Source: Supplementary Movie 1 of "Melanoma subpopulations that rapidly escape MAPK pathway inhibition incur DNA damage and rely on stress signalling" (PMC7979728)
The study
The authors track single human melanoma cells carrying the BRAF V600E mutation by time-lapse microscopy, with and without inhibitors of the MAPK pathway such as the BRAF inhibitor dabrafenib, to follow how individual cells respond over several days.

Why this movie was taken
It is the untreated condition, for comparison with drug-treated cells. A375 melanoma cells expressing the CDK2 activity sensor DHB-mCherry (shown in grey) grow in phenol red-free full-growth medium with no drug. CDK2 activity is read as the ratio of cytoplasmic to nuclear sensor signal, so a nucleus darker than its cytoplasm means higher activity. Top: the cell image, with a yellow arrow marking one tracked cell. Bottom: the CDK2 activity trace of that cell against time in hours; red dots mark mitosis. Wide-field imaging, 10x objective. The printed clock runs from 0.3 to 132.0 hr over 396 frames, about 20 min per frame (the methods state 15 min). No scale bar is given.

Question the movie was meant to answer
How does CDK2 activity behave over time in a single melanoma cell without drug, and how does it relate to cell division?

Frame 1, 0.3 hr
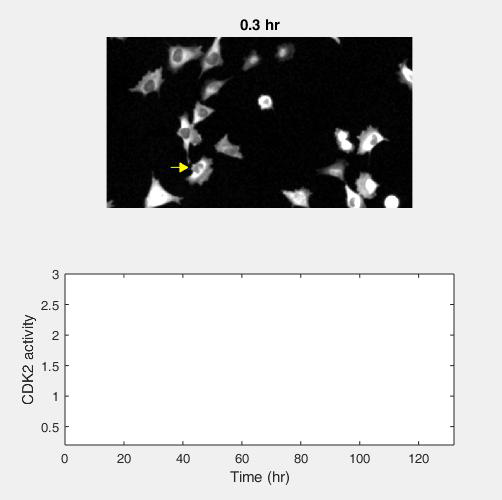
These A375 melanoma cells are probably cycling out of step with one another, with BRAF V600E supplying much of the growth signal inside each cell and the full growth medium supplying the rest. BRAF V600E signals without needing upstream RAS activation and keeps MEK and ERK active. In work on other cells, ERK raises cyclin D, CDK4/6 and then CDK2 phosphorylate Rb, and the freed E2F makes cyclins E and A, which activate CDK2 further and carry the cell through S phase toward mitosis. The DHB-mCherry sensor reads this step: CDK2 phosphorylates the DHB fragment, which shifts from nucleus to cytoplasm. With no drug present, the movie asks how one cell's CDK2 activity rises and falls around its divisions.

The spread of cell-cycle states is already visible. Several upper cells have nuclei clearly darker than their cytoplasm, so CDK2 is active and they are probably in S or G2. A couple of cells toward the right hold the sensor in bright nuclei, as expected for low CDK2 activity, in early G1 or quiescence. Compact, rounded cells may be in or near mitosis, though poor attachment or death could look similar. The tracked cell is spread and in interphase, with a nucleus somewhat dimmer than the bright cytoplasm around it, suggesting at least moderate CDK2 activity. Its trace is still empty, so its phase cannot be assigned yet.

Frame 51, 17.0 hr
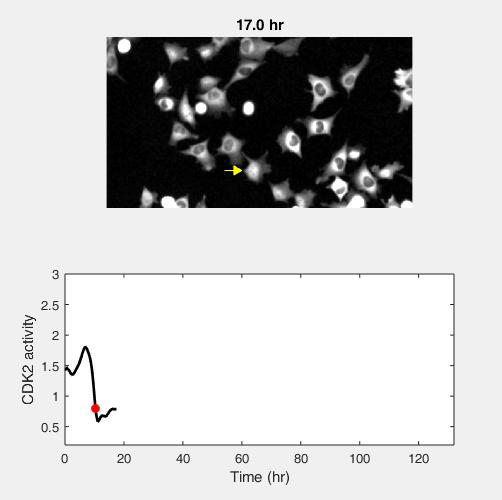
The tracked cell finishes one cycle and its followed daughter re-enters G1, with CDK2 activity resetting across division. The trace starts near 1.45, climbs to about 1.8 by 7 hr, and mitosis is marked near 10 hr, so the phase left open earlier was probably S or G2. At 6 hr the nucleus is clearly dark, with the sensor pushed into the cytoplasm. By 11.3 hr two compact, rounded daughters lie side by side; they then respread, and the followed daughter's nucleus is now brighter than its cytoplasm.

The fall to about 0.6 fits cyclin destruction by APC/C and dephosphorylation of DHB, known from other work. Its timing is less certain: nuclear envelope breakdown mixes the compartments, and smoothing could spread the drop earlier.

Activity has since crept to about 0.8, too little to tell whether this daughter is committing to another cycle or pausing. Many neighbours keep dark nuclei, so the population remains active and unsynchronised.

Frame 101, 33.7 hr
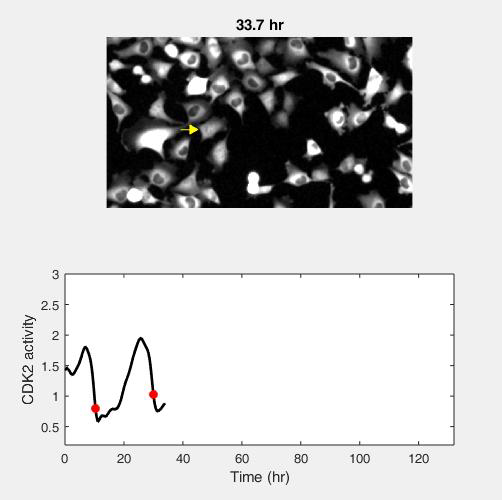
The followed daughter commits to a new cycle and divides again, settling the earlier question: its low-CDK2 period was a G1 interval, not lasting quiescence. CDK2 activity stays below about 0.8 until roughly 18 hr, 8 hr after division, then climbs steadily to about 1.95 near 25.5 hr as the nucleus turns from bright to clearly darker than its cytoplasm. In other cells, such a rise reflects cyclin E and then cyclin A activating CDK2, with Rb phosphorylation and E2F reinforcing each other. S phase probably falls within this climb, but DHB does not show DNA replication directly.

Mitosis is marked near 30 hr, about 20 hr after the last. The nucleus is still dark at 28 hr; by 31 hr the tracked cell is compact beside a similar cell, probably its sister, and it then respreads without a dark nucleus. Activity resets to about 0.75 and has already edged up to 0.87. This shallower reset may hint at faster re-entry, but it is too early to tell.

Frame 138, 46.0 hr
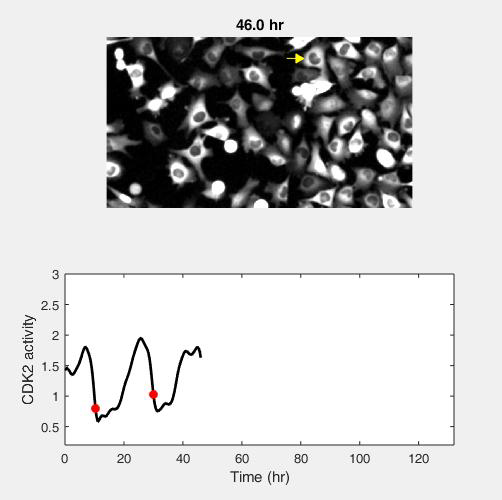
The followed daughter commits to a third cycle, again after only a short G1. CDK2 activity holds near 0.9 until about 36 hr, roughly 6 hr after division compared with 8 hr last time, then climbs to about 1.7 by 41 hr. The sensor moves with it: the nucleus shows no dark contrast at 35.7 hr but is clearly darker than the cytoplasm by 42 hr. The hint of faster re-entry gains modest support, though two cycles of one cell could differ by chance. Carry-over of cyclin D or of Rb phosphorylation from the mother is one possible cause, but neither is measured here.

Activity then hovers between about 1.65 and 1.8, probably during S or G2, and dips at the very end. The cell is still spread with a dark nucleus at 46 hr, so it has not entered mitosis; the dip could be a small fluctuation or the smoothed leading edge of a mitotic fall. It has also moved far past its neighbours, so it keeps migrating while preparing to divide.

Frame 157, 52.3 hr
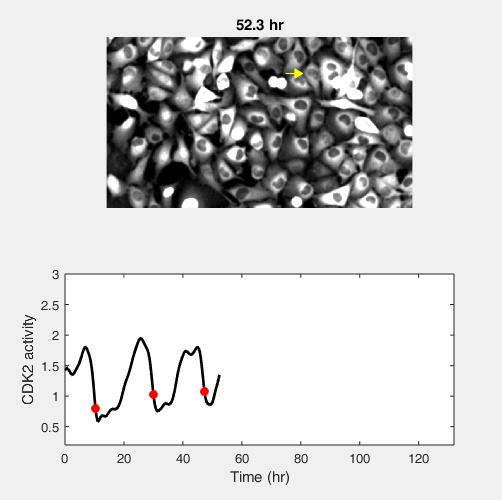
The tracked lineage divides a third time, and the followed daughter rebuilds CDK2 activity almost at once. Mitosis is marked near 47.3 hr, about 17 hr after the last. The cell keeps a dark nucleus to 46.7 hr, is compact and very bright around 47 to 48 hr, then flattens by about 49 hr without a dark nucleus. The trace had begun to fall by about 46 hr, before the cell rounded, so smoothing probably brings the mitotic drop forward.

Activity bottoms near 0.86 and rises from about 50 hr, under 3 hr after division, reaching 1.35 as the nucleus becomes slightly darker than the cytoplasm. The low period has shortened from 8 to 6 to under 3 hr, strengthening the case for faster re-entry in this lineage. In other cells, mothers with high p21 pass it to their daughters and those daughters tend to pause (PMC5364389), so an early riser may have inherited little p21; that is possible here but unmeasured. Despite tighter packing, many neighbours keep dark nuclei, so crowding has not visibly silenced CDK2.

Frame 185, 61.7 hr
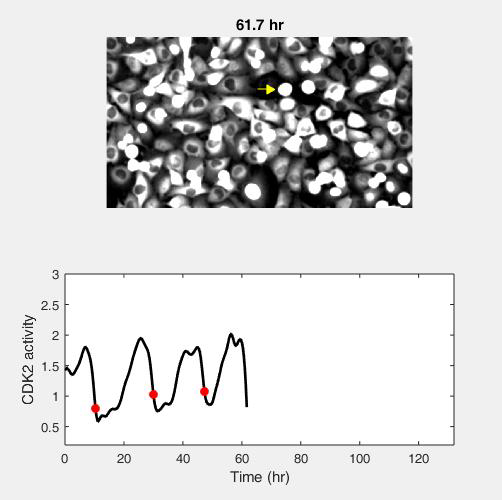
The tracked cell completes another CDK2 rise and enters mitosis. Activity climbs without pause to about 2.0 by 56 hr, then stays near 1.85 to 1.95 until almost 60 hr, probably through late S and G2. The cell keeps a clearly dark nucleus to 61.3 hr; at 61.7 hr it is a compact, very bright sphere, the same change it made before its earlier divisions. A cell pressed against it rounds in the same 20 min and is possibly its sister, since sisters of other cells have correlated G1 lengths (PMC5364389).

The ratio has plunged to about 0.83, but it was falling steeply by 61 hr, while the nucleus was still dark, so smoothing must account for part of the drop. Once the nuclear envelope breaks down, the sensor also mixes through the cell and the ratio no longer reports activity cleanly. No mitosis is marked yet. If the cell divides now, this cycle lasted about 14 hr, after 20 and 17, with most of the saving in G1.

More neighbours are also compact and bright, through mitosis, crowding or perhaps some death, yet many still keep dark nuclei.

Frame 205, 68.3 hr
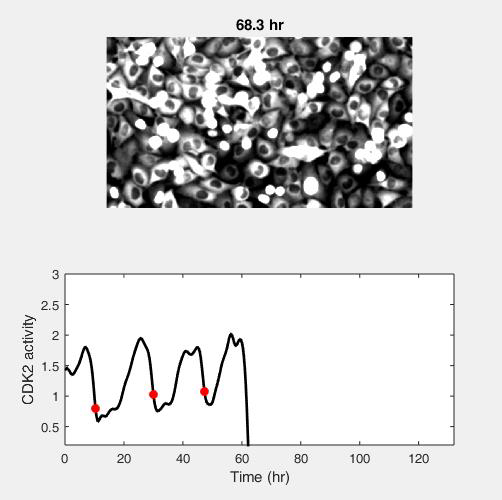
The tracked cell divides a fourth time, although its trace does not record it. The sphere of 61.7 hr is replaced at 62.0 hr by two touching, smaller bodies in the same place, still paired at 62.3 hr, and the neighbour that rounded with it splits in the same way. The arrow is gone from 62.0 hr and no new mitosis is marked, so tracking stopped just as the daughters formed. Counted from rounding, this cycle took about 14.5 hr, after 20 and 17. The trace runs straight off the bottom of the plot near 62 hr; after its three marked divisions the ratio never fell below about 0.6, so this plunge most likely reflects the end of tracking, not a CDK2 shutdown. The daughters cannot be followed with confidence.

The surrounding population goes on cycling without drug. At 68.3 hr many crowded, spread cells still have nuclei clearly darker than their cytoplasm, so BRAF-driven proliferation has probably not yet been halted by contact or nutrient depletion.

One cell low in the layer does not join in. Its oval nucleus, several times the area of its neighbours' nuclei, stays packed with sensor inside a broad, dim cytoplasm from about 53 hr to 68 hr, longer than the tracked lineage's last cycle. It is probably an enlarged, low-CDK2 cell that has left the cycle; polyploidy could explain the size but is not measured.

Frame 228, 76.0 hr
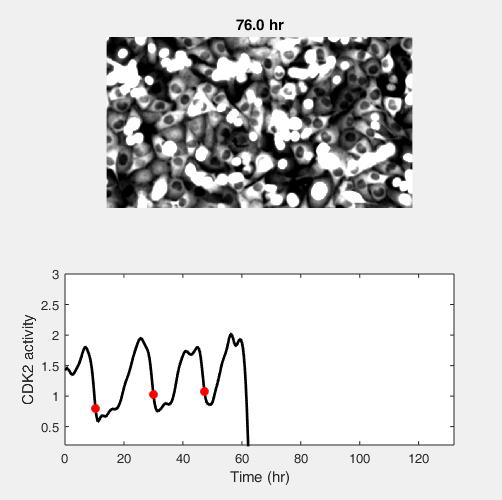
The untreated population keeps cycling as it crowds; the followed lineage's trace stays ended at about 62 hr. At 76 hr many spread cells still hold the sensor outside dark nuclei, so CDK2 remains active in much of the layer. Some others, such as a group toward the lower left, show little nuclear contrast, which fits lower CDK2 activity, but one snapshot cannot separate a normal G1 from contact-induced arrest.

Compact, very bright cells increasingly gather in clumps and chains. Many are probably dividing: the tracked cell was round and bright for about 2 to 3 hr of each 14 to 20 hr cycle, so roughly a tenth or more of an unsynchronised layer should look like this at any time. Others may be piling onto neighbours or dying; signal saturation hides their nuclei.

The large bright oval low in the layer, toward the right, is the sensor-filled nucleus followed since about 53 hr. It keeps nearly the same size and its dim surrounding cytoplasm for 23 hr without dividing, far too long for mitosis. The enlarged cell therefore seems to hold CDK2 low beside rapidly cycling neighbours, and shows that a bright, compact shape alone is a poor count of mitoses.

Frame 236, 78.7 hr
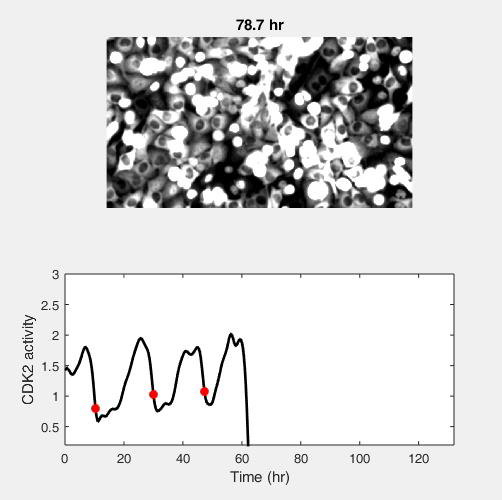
The crowded layer rearranges quickly without drug, while CDK2 stays active in many of the cells still attached; the followed lineage's trace remains ended. Chains of compact, bright cells break into separate spheres and new clumps within about an hour, and a sparse gap opens low in the field. Cells rounding, splitting and respreading out of step would give such turnover, as the tracked cell went from sphere to pair in 20 min; loosely attached or dying cells riding on the layer may add to it, and saturation prevents a count. Dim, round bodies in the gap are close to nuclear size, and some have a darker spot inside like a nucleolus, so they may be sensor-filled nuclei of faint, low-CDK2 cells; dead remnants remain possible.

The large bright oval keeps its size to the end of the interval. Its rim brightens and merges with it at 78.7 hr as neighbours close in, so its rounder outline then is no sign of mitosis or death.

A large, weakly expressing cell toward the upper right appears to hold two dark nuclei from about 77 hr onward. Failed cytokinesis is a plausible origin, but two closely apposed cells could look alike.

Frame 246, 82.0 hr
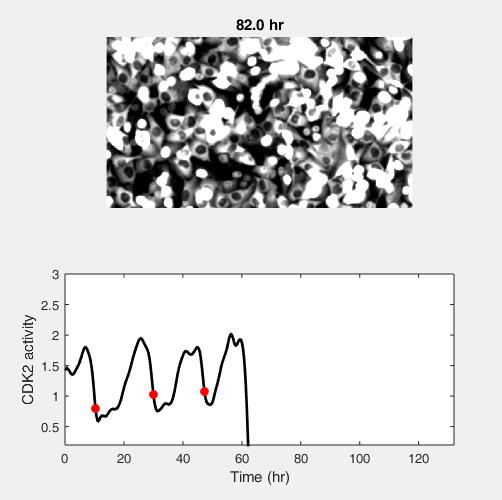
The untreated layer keeps its CDK2-active cells while its bright, rounded cells go on regrouping, and cell death is still not shown. At 82 hr many spread cells still have nuclei darker than their cytoplasm, so crowding has not shut off CDK2 across the layer. The followed lineage's trace stays ended.

Three small, smooth, round bodies are clear near the middle from about 81 hr and remain at 82 hr, and similar bodies linger in the low gap. They are about the size of neighbouring nuclei or slightly smaller and do not break up while in view, so sensor-filled nuclei of thin, low-CDK2 cells fit at least as well as apoptotic remnants. No cell was followed into them.

The large sensor-filled nucleus still has its grey surround at 79.3 and 81.0 hr, then is hidden in a bright clump by 82.0 hr. It has not divided in about 28 hr, which argues against mitosis and mitotic arrest and supports an enlarged cell resting with low CDK2. The two-nucleus cell stays visible to about 80 hr, which supports binucleation, before neighbours obscure it.

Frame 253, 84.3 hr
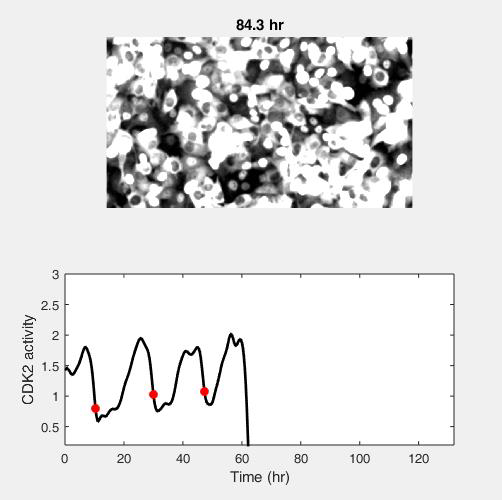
The crowded layer keeps CDK2 active in many attached cells at least until 84.0 hr, when dark nuclei still stand out. By 84.3 hr nuclear contrast has weakened across much of the field in a single 20 min step. CDK2 is unlikely to switch off in so many unsynchronised cells at once, and the dark background brightens along with the cells, so a focus or exposure change is the better explanation. The followed lineage's trace remains ended.

Bright cells pack more tightly toward the lower right, and some show dark nuclei, so part of this group is probably viable, CDK2-active cells. The large sensor-filled nucleus stands apart again from 82.3 to 84.0 hr with its grey surround, unchanged in shape and still undivided about 31 hr after it was first clear. One untreated cell can thus probably stay out of the cycle while its neighbours divide.

The small bodies in the middle persist intact, and those in the low gap keep dim surrounds. Both suit sensor-filled nuclei of faint, low-CDK2 cells, although dead remnants are not excluded.

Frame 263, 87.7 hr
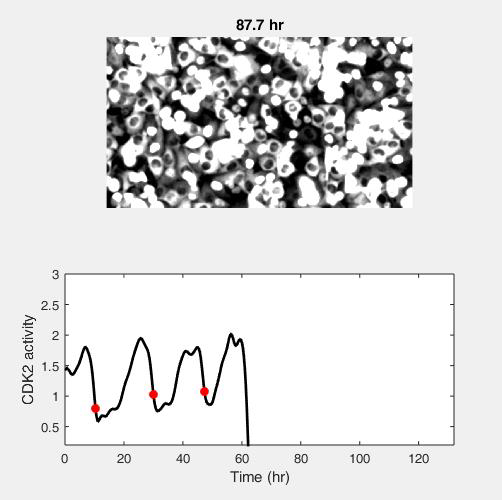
The attached A375 cells still have active CDK2 at nearly 88 hr without drug, so crowding has not brought a general cell-cycle exit. Dark nuclei ringed by bright cytoplasm are already sharper at 84.7 hr, clear again by 85.0 hr, and remain so at 87.7 hr. Recovery beginning within 20 min supports a focus or exposure lapse at 84.3 hr, since unsynchronised cells would hardly lose and rebuild CDK2 activity together. The followed lineage's trace remains ended.

The layer also stays mobile: the dense lower-right group breaks up, and cells with dark nuclei come to occupy part of the former low gap. Migration or respreading probably explains this better than division, which was not followed there.

The small round bodies near the middle keep close company until about 85.3 hr, and at least two stay side by side, intact, to about 87 hr. Lasting about 6 hr without fragmenting, they look more like sensor-filled nuclei of low-CDK2 cells than debris, though dead remnants cannot be excluded. The large sensor-filled nucleus can no longer be identified with confidence, leaving the fate of that enlarged cell unresolved.

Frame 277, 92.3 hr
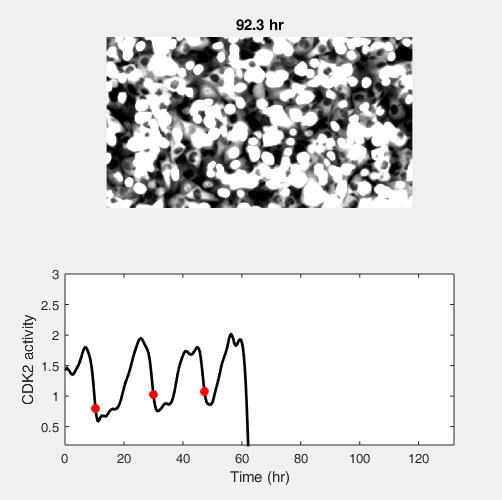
The untreated culture grows more crowded, and very bright cells hide more of the layer, without evidence of a wave of division or death. The area of saturated signal rises from about a quarter of the field at 87.7 hr to about 30 per cent at 92.3 hr. This continues a gradual rise under way since about 50 hr, so it fits steady accumulation of cells and sensor signal better than a sudden event. Well-spread cells with sharp dark nuclei become fewer in view. Dividing cells, cells piled on neighbours and dying cells could all contribute to the clumps, and saturation prevents telling them apart.

CDK2 has not shut off in the cells beneath: at 92.3 hr several flat cells, including some low on the left, still have dark nuclei. In another untreated A375 culture from the same study, shown with less saturation, bright round cells likewise sit over a layer that mostly keeps dark nuclei after several days. A flat cell in the upper left-centre instead holds a bright nucleus at 91.7 and 92.3 hr, fitting low CDK2 in G1 or quiescence. Because bright cells hide much of the layer, fewer visible dark nuclei cannot be read as population-wide exit. The followed lineage's trace remains ended.

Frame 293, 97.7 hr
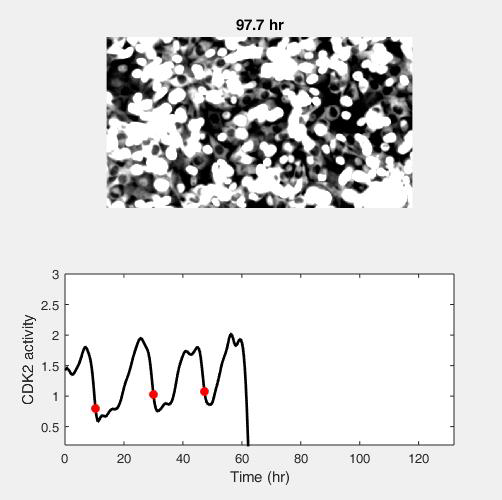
The attached cells keep CDK2 active at nearly 98 hr, so crowding without drug has still not produced a general exit from the cycle. As the bright cells regroup, more flat cells come into view, and by 97.7 hr many in the middle and right of the layer show nuclei darker than their cytoplasm. This supports the earlier suspicion that overlying cells were hiding the layer at 92.3 hr, and it weakens any reading of their scarcity as cell loss.

The bright cells increasingly merge into broad masses, with the one at the lower right growing especially from about 96.7 hr, while darker spaces open elsewhere. Crowded melanoma cells are probably piling up or clumping rather than spreading evenly, which would fit weak contact inhibition under BRAF V600E signalling. Saturated signal hides their nuclei, so division, loosening and death cannot be separated within these masses. The followed lineage's trace remains ended.

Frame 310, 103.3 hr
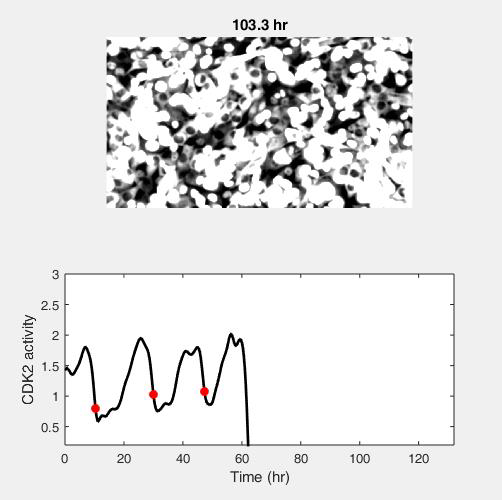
The untreated layer still contains CDK2-active, probably proliferating cells beyond 103 hr, even though bright cells now cover much of it. A group of flat cells left of the middle keeps nuclei clearly darker than the cytoplasm from about 100 to 102 hr, and scattered dark nuclei remain at 103.3 hr. This repeated exclusion of the sensor fits continuing BRAF-driven S/G2 progression, although no division can be followed. A cell low in the centre instead has a nucleus brighter than its surround at 103.3 hr, so low-CDK2 cells, in G1 or quiescence, coexist with them.

Not all the brightest cells are rounded or dying: a long, thin one near the top stays stretched from about 100 hr onward, which suggests firm adhesion and strong sensor expression. Signal saturation can therefore make healthy spread cells merge into apparent masses. Small bright bodies in the central gap by 102 to 103 hr could be dead fragments or small sensor-filled nuclei. The followed lineage's trace remains ended.

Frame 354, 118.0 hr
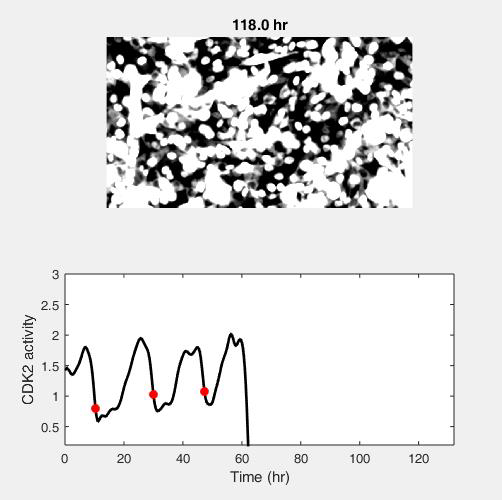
The untreated culture is probably shifting toward more low-CDK2 or dying cells as it overgrows, though CDK2 activity persists in some. Flat cells with nuclei darker than their cytoplasm are still clear at 105.7 hr, and a few remain low in the layer at 110.7 and 113 hr, but by 118 hr only scattered examples can be made out. Over the same interval, separate, smooth, bright ovals of roughly nuclear size become common in the gaps, especially right of the middle from 113 hr onward.

These ovals could be sensor-filled nuclei of G1 or quiescent cells whose faint cytoplasm is lost against the background, which would fit mitogen depletion or contact raising p27 or p21, as in other cells. Small rounded or dying cells could look the same. Gaps between cells widen and close repeatedly, partly with overall brightness, so I would not read the open space at 118 hr as cell loss. The long cell near the top remains stretched, consistent with firm adhesion. The lineage's trace remains ended.

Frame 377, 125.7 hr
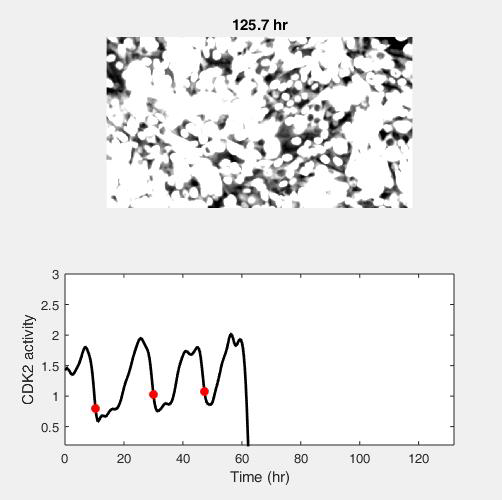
The ageing, crowded culture probably contains attached low-CDK2 cells beside a minority still running CDK2, and nothing shows that it is mostly dying. Right of the middle and low in the layer, many smooth bright ovals persist to 125.7 hr. They are about the size of nuclei and smaller than the tracked cell when it rounded for mitosis, and they resemble the sensor-filled nuclei of low-CDK2 cells in the study's dabrafenib movie, so sensor-filled nuclei of flat cells in G1 or quiescence are the best fit. The grey surround around them at 121.7 and 125.7 hr adds little, because the darkest parts of the whole field brighten in the same frames. Depleted mitogens or contact raising p27 could hold CDK2 low, but neither is measured.

Exit is not complete: at 125.7 hr a small group right of the middle, and others near the right edge, still have dark nuclei, so CDK2 stays active nearly 126 hr without drug.

The "empty" gaps at 120.7 hr turn grey an hour later as the field brightens, too fast for regrowth, so neither frame shows whether cells were lost. The followed lineage's trace remains ended.

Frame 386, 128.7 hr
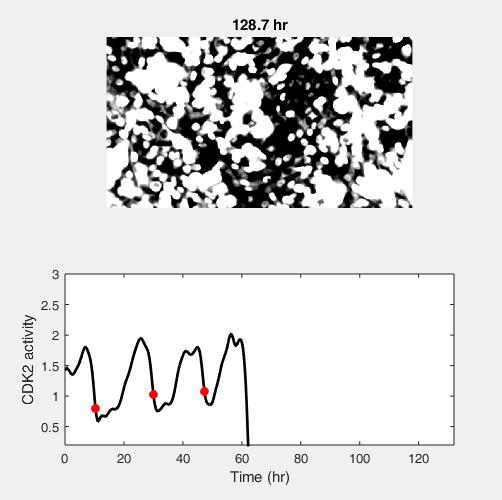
The ageing layer probably keeps its mixed state: flat cells with low CDK2, a minority still CDK2-active, and thick clumps hiding the rest. Right of the middle, a patch of bright ovals stays together for most of the 3 hr. That persistence, and their nuclear size, strengthens the reading of sensor-filled nuclei in attached G1 or quiescent cells. The grey surround around them fades by 126.7 hr, partly returns at 127.0 hr, then fades again as the whole field darkens, so it cannot be counted as evidence for cytoplasm.

By 128.7 hr the ovals look smaller and dimmer. Nuclear shrinkage in dying cells is possible, but the field-wide darkening explains it more simply, so the wider gaps do not show cell loss.

Beside this patch, cells with dark nuclei remain visible to about 127.7 hr, and a few persist elsewhere at 128.7 hr, so CDK2 exit is still incomplete. The followed lineage's trace remains ended.

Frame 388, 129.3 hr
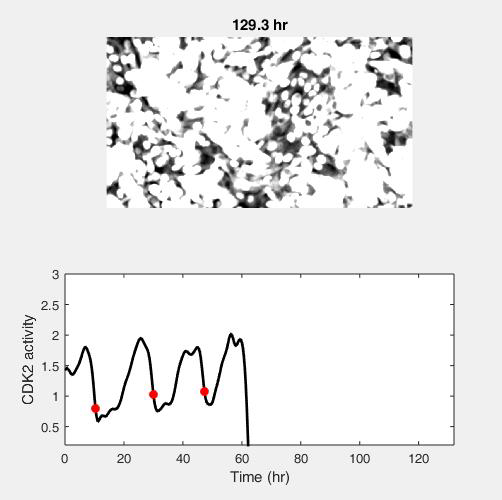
The low-CDK2 cells right of the middle are probably still attached and intact, because the ovals that looked small and faint at 128.7 and 129.0 hr are full-sized and bright again at 129.3 hr, in the same patch. Dying nuclei would not shrink and then recover in one 20 min step, so this makes the shrinkage I left open at 128.7 hr unlikely and fits sensor-filled nuclei in flat G1 or quiescent cells. A grey surround also appears around them, but even the blackest areas of the field brighten strongly in this one frame, so it may be background or out-of-focus light and does not show cytoplasm.

The same brightening fills most of the apparent gaps, so it says nothing for or against cell loss. At the edge of this patch, a few nuclei stand out darker than their bright cytoplasm, so CDK2-active cells still sit directly beside low-CDK2 ones. Elsewhere saturation hides the nuclei, and the proportion of each state cannot be judged. The followed lineage's trace remains ended.

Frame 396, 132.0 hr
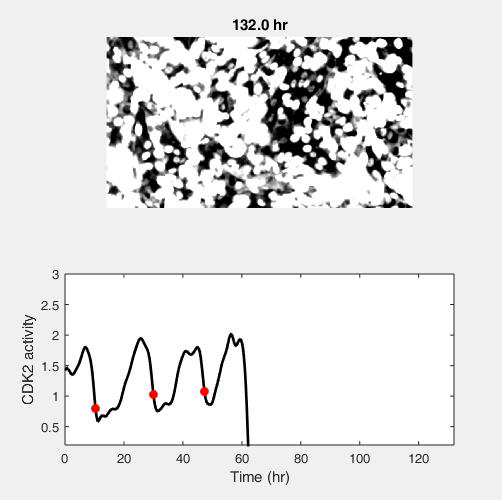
The untreated culture ends as a crowded mix of cell-cycle states, without a visible population-wide change over these last 2.7 hr. Right of the middle, the bright ovals stay grouped while the field brightness falls and recovers, which fits sensor-filled nuclei of attached G1 or quiescent cells. A few dark nuclei beside them, clear at 130.3 hr, show that some cells still run CDK2, but saturation prevents a count and few are clear at 132.0 hr.

The tracked lineage answers the main question. CDK2 activity climbed to about 1.8 to 2.0 before each of four mitoses, three of them marked and the fourth seen as the cell rounded and split at 61.7 to 62.0 hr. It dropped across the marked divisions, never below about 0.6, then rose again after ever shorter lows, with no lasting quiescence before tracking ended near 62 hr. Sustained BRAF V600E signalling probably drives this repeated commitment: in the study's dabrafenib movie, a tracked cell instead sinks to about 0.3 after one division and stays low for days. ERK itself was not measured in either movie.

